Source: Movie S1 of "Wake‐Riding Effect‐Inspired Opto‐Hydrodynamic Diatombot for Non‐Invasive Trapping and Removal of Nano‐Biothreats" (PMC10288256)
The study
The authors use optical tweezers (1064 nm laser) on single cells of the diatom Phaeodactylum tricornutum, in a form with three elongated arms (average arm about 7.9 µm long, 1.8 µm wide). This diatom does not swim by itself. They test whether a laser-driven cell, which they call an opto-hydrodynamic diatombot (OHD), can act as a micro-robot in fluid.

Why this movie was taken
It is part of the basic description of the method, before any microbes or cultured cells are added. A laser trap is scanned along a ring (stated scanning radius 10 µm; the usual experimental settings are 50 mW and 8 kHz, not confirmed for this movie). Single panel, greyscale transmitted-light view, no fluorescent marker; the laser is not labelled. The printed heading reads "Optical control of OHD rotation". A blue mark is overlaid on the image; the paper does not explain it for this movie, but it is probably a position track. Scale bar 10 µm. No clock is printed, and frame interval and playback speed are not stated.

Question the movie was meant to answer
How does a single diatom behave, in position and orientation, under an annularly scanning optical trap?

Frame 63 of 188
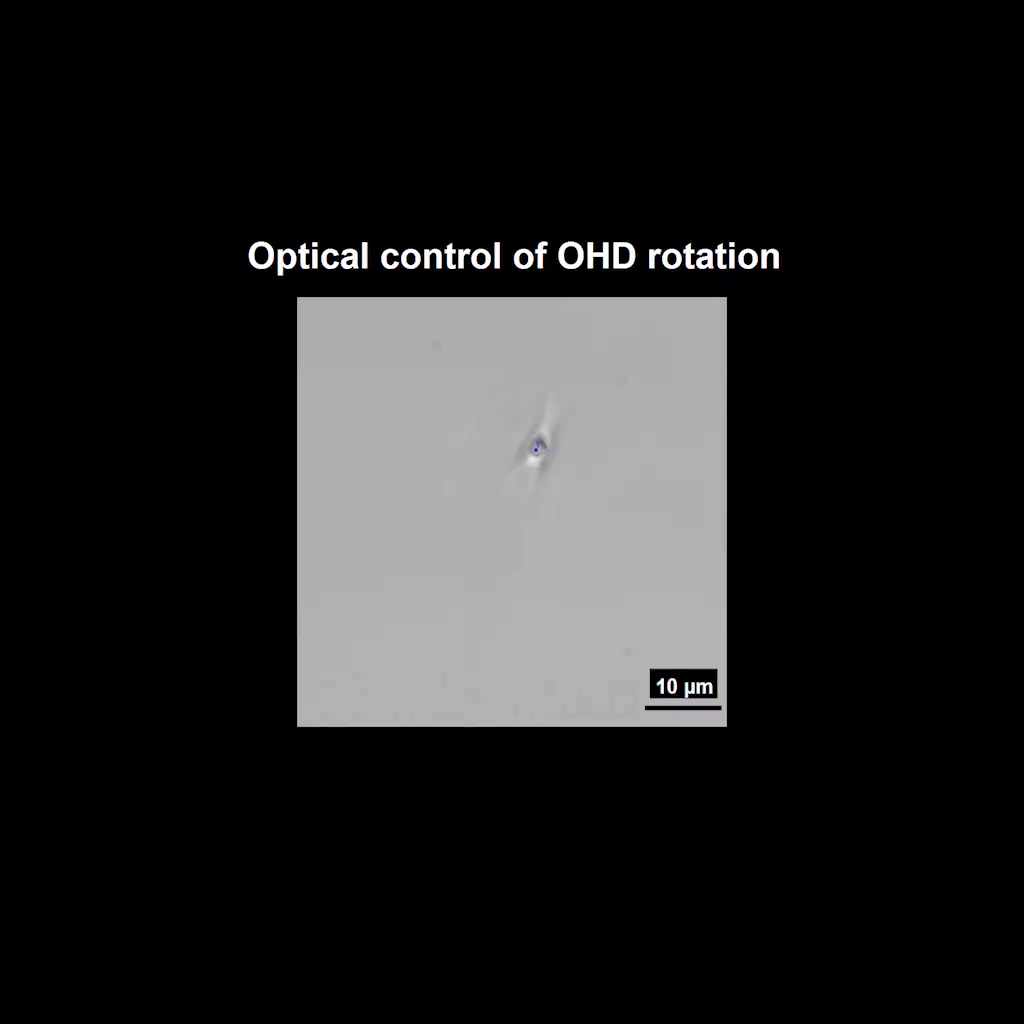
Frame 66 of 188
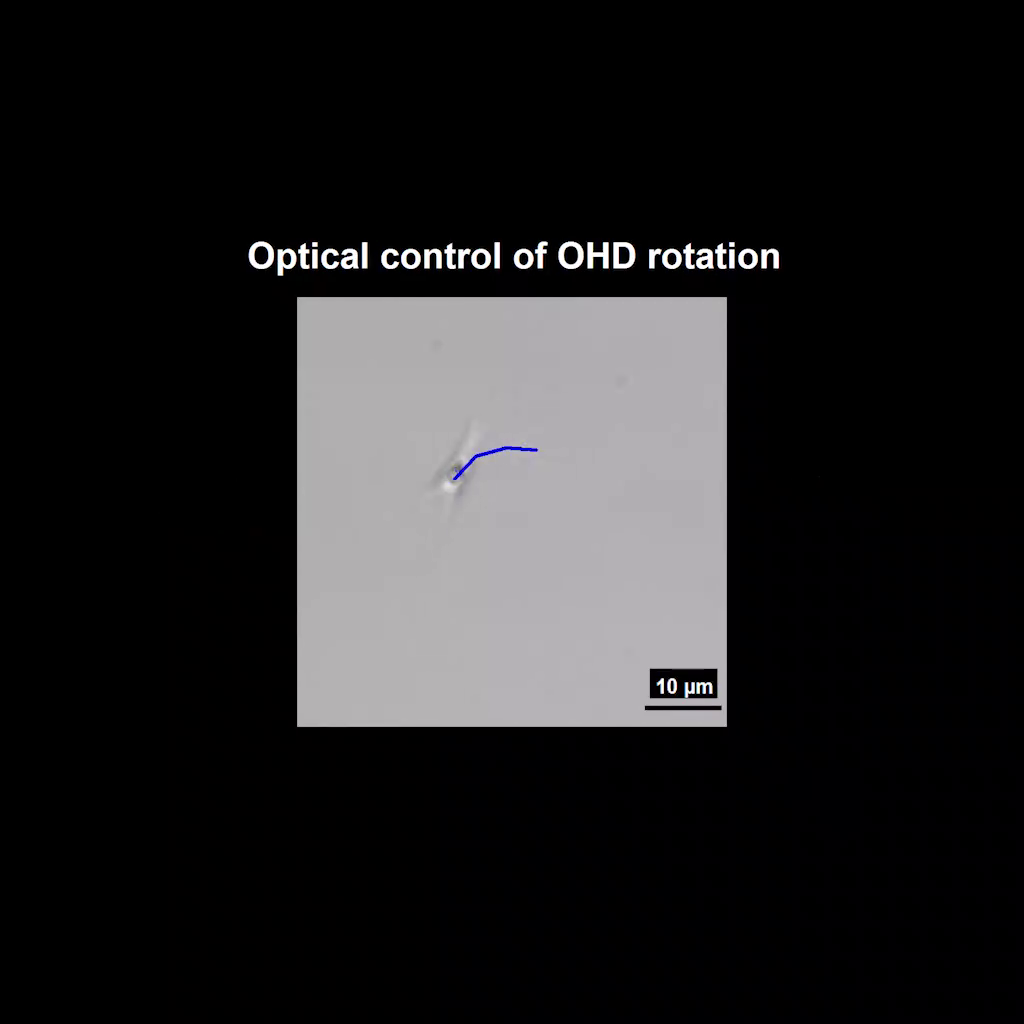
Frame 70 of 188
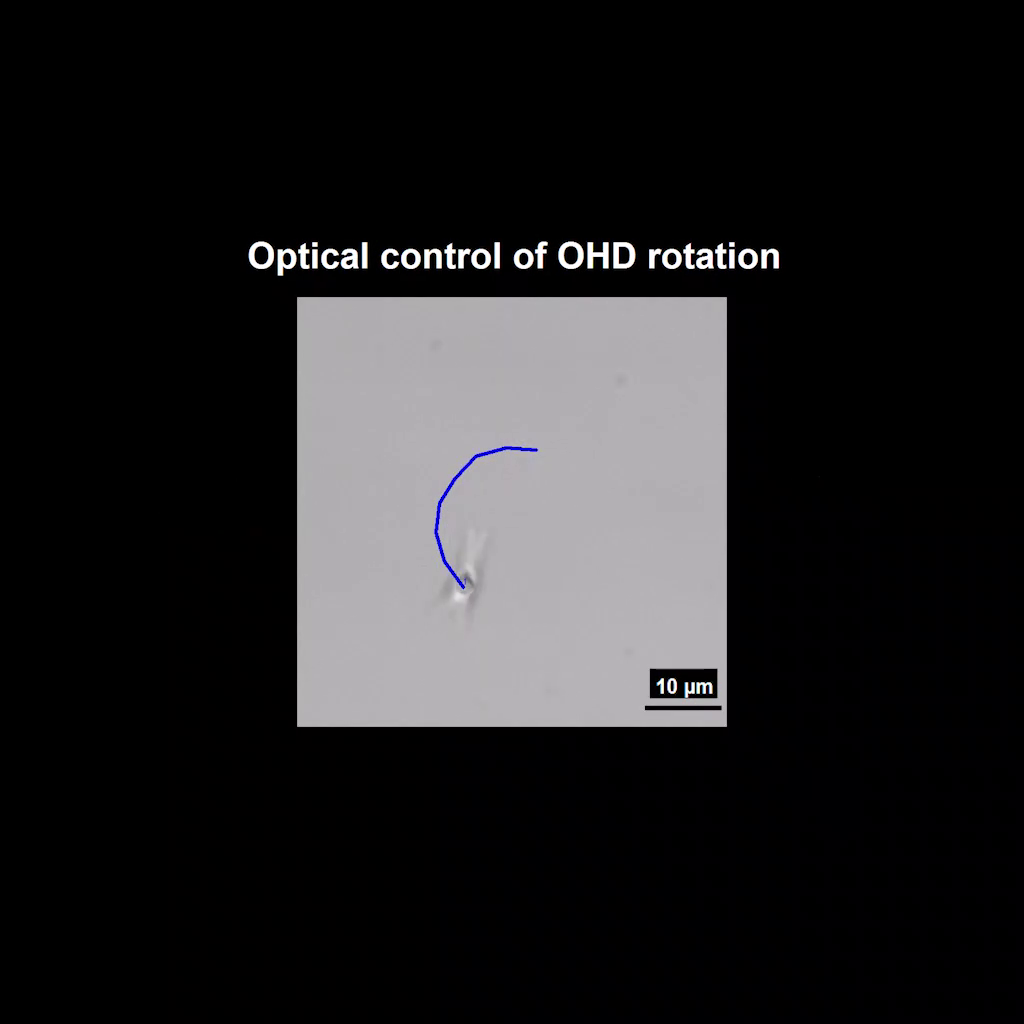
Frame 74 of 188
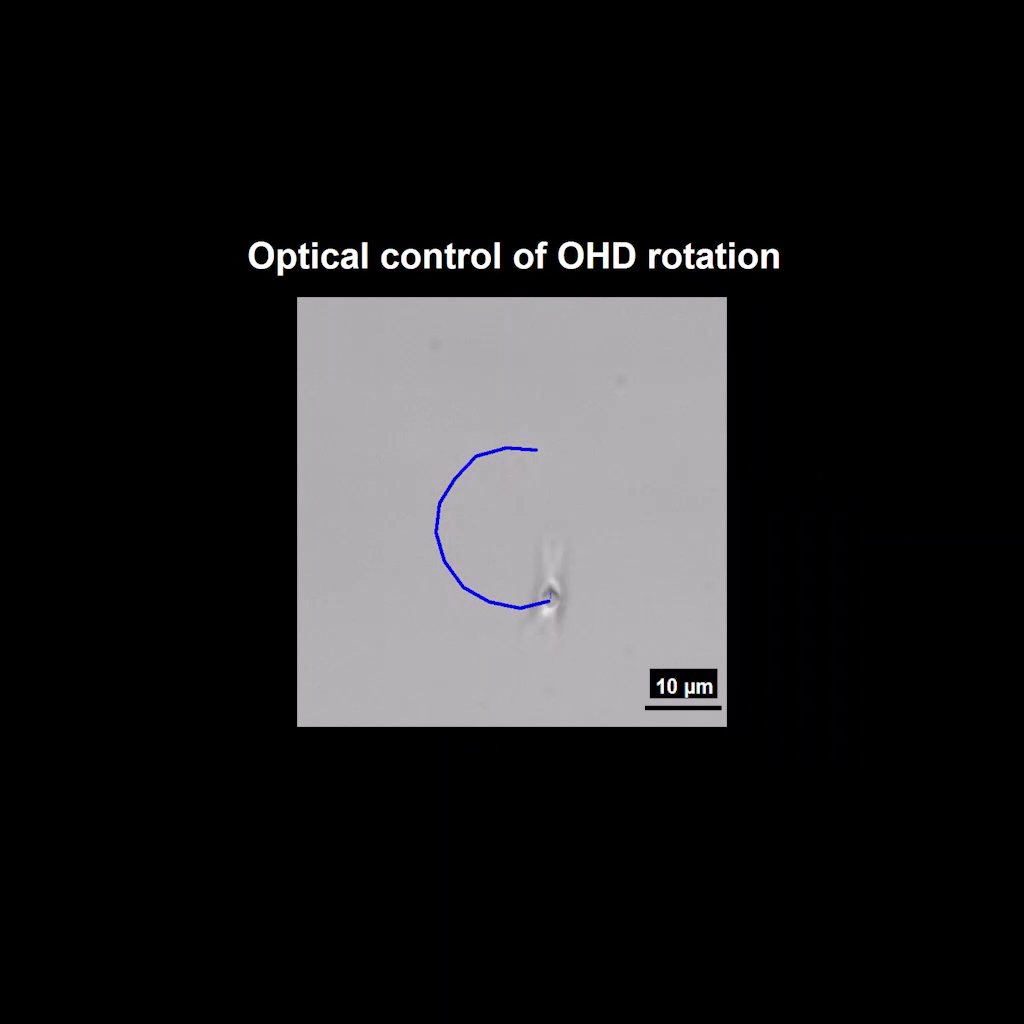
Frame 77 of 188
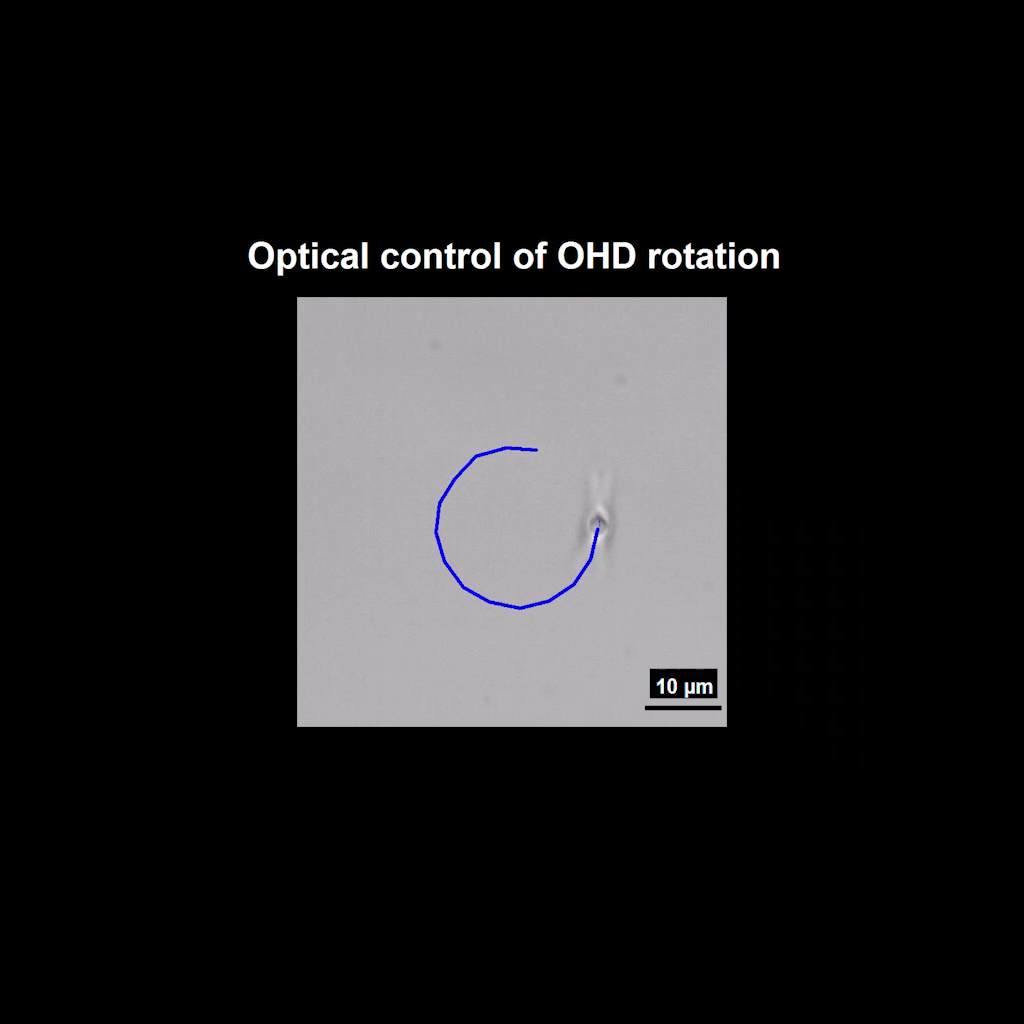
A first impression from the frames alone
The cell keeps a fixed compass direction while its position orbits. Seen: the long arm stays within about 30° of one direction at every place on the ring, over nearly seven laps, while the heading turns through almost 360° per lap (compare frames 81, 91, 113, 127, 155, 188). Notes: the direction at each place repeats to within a few degrees. Inference: drag on a freely pivoting, body-gripped cell should make the arm creep or follow the path. Anchoring suggests an aligning torque fixed in the laboratory frame, for example from linear polarisation acting on an anisotropic cell, or from an elongated focus. If so, 'rotation' is really curvilinear translation, and the azimuth would be a separately controllable degree of freedom. A lone cell under one beam setting cannot identify the source.

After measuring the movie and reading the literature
Laser-driven diatom circles without turning to follow
In all four filmed diatoms that were measured, a cell carried round a ring by a laser trap did not turn to follow its path, and in the first movie it rocked about 12 degrees either side of one direction each lap, whereas the paper's own simulation makes the cell turn with the path.

What cannot be tested comes first: no movie varies polarisation, beam shape, scan direction or power, so the cause of any aligning torque is unknown.

Does a cell carried round a ring turn like a car on a roundabout, or keep its facing like a gondola on a Ferris wheel? The first reader saw the second, and the pixels agree. In S1 one cell completes 6.99 laps while its image rotates only between -7 and +19 degrees about a mean template. The rocking is nearly a sine wave of 11.7 degrees, locked to ring position in 7 of 7 laps; drift is between -0.23 and +0.12 degrees per lap. The matching scheme recovered full turning in 32 of 32 synthetic path-following cells.

The lack of path-following holds in 4 of 4 measured cells: S1, and one each in S3, S5 and the E. coli panel of S4. In those three, axes concentrate at 0.81-0.98 in the laboratory frame but 0.02-0.07 relative to the path, leaving aside one S4 stretch with three usable frames. The simulated cell of Movie S2 does the opposite, keeping 90.2 +/- 0.4 degrees to the radius.

A lasting fixed direction is a narrower result: 2 of 4 cells. S1 and S3 return to theirs, S3 over about 86 laps. Against it, S5 moves by about 28 degrees before slowing, and S4 points at 304, 131 and 183 degrees in successive segments. A compass common to all cells is not supported.

Is a torque needed? A body merely translated at low Reynolds number does not turn, so keeping direction is the default and the reader's argument is incomplete. The rocking is more telling. If it came from off-centre drag on a freely pivoting cell, it should leave a net turn of 7.6 degrees per lap in S1, and 8 to 16 in S5. S1 shows none; S5 shows 1.1 to 1.5, slowing. That favours a weak restoring torque in S1 (inference, about 60%). Against it, rocking phase differs between movies, S4 shows no significant rocking, and tilt or a field-dependent trap could cause the rocking instead.

The paper calls the motion rotation. Figures 1 to 4, S3 and S10 and the passages read do not plot or state azimuth; Figure 5 and other supplementary figures were not opened. The nearest opened paper has Janus spheres held at an azimuth set by linear polarisation. What remains new is the measured lack of turning in four orbiting diatoms and its mismatch with the model. This is a new case of a known kind, useful mainly as a correction: the filmed arms meet the flow differently round the ring. Rotating polarisation and focus separately would decide the cause.

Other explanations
(1) No torque: translation with the trap near the drag centre plus slow Brownian turning. For: predicts no path-following; my rough estimate of free diffusion is about 6 deg over S1 if the orbit is 200 rpm, so S1 alone barely excludes it; S5 and S4 do wander. Against: S3 block medians 80.8, 78.9, 79.3, 72.0, 80.1 deg over 86 laps, and the wobble without creep in S1. About 30%. (2) The wobble is tilt, defocus or a trap varying over the field, not drag-driven turning. For: phases differ between movies. Against: in S1 the pattern rotates nearly rigidly (median correlation 0.98). About 35% as cause of the wobble; the main observation stands either way. (3) One compass direction for all cells, e.g. polarisation. For: S1 about 73, S3 about 79 deg. Against: S5 and S4. The S4 axes (124, 130, 3 deg) could be equivalent poses of a three-armed body, but that is post hoc. About 20%. (4) Edited or rotated footage: background specks are still; under 3% for S1. For S4 an edit between segments is unresolved. (5) Aliasing of a spinning cell: needs whole turns per frame in several movies; under 2%.

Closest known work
Nearest opened: PMC9031658 (passages), a Janus sphere in a linearly polarised trap settles at an azimuth set by polarisation, with azimuthal torque weaker than pitch torque. Same: azimuth held in the lab frame by a single trap. Different: no orbit, no cell, no drag competition. PMC5318951 (passages): rods in one Gaussian trap align with the optical axis and several traps are used to fix another direction; diatoms cited. Same: elongated bodies and drag. Different: no orbit in one trap. Abstract only: PMC11468885 (gold nanorods carried by curved traps with orientation control), PMC12965037 (spin plus revolution of liquid-crystal particles). What is left as new: measured absence of turning in 4 orbiting diatoms and its mismatch with the paper's simulation. Six searches, open-access titles and abstracts only.

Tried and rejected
Second moments and structure tensor on S1 gave spurious swings because of the blue line; replaced by masked registration. The first S5 track locked onto the HL-60 cell; a local background was used, and S5 frames 820-1090 were dropped because the track still jumped. The first S5 period was wrong (its wobble and creep figures are discarded), corrected in a check. In a check S4 showed no phase-locked wobble above the shuffled null (3.7 vs 7.4 deg), so the wobble is not claimed for S4. S3 angles use moments of a faint cell (wobble 4.7 deg, R2 0.17). The splice test between S4 segments found no background step, which does not exclude an edit. Odd-lap same-phase pairs do not exist because of frame sampling. The S1 drift error of 0.05 was too narrow and is replaced by the lap bootstrap. A universal compass direction was rejected.

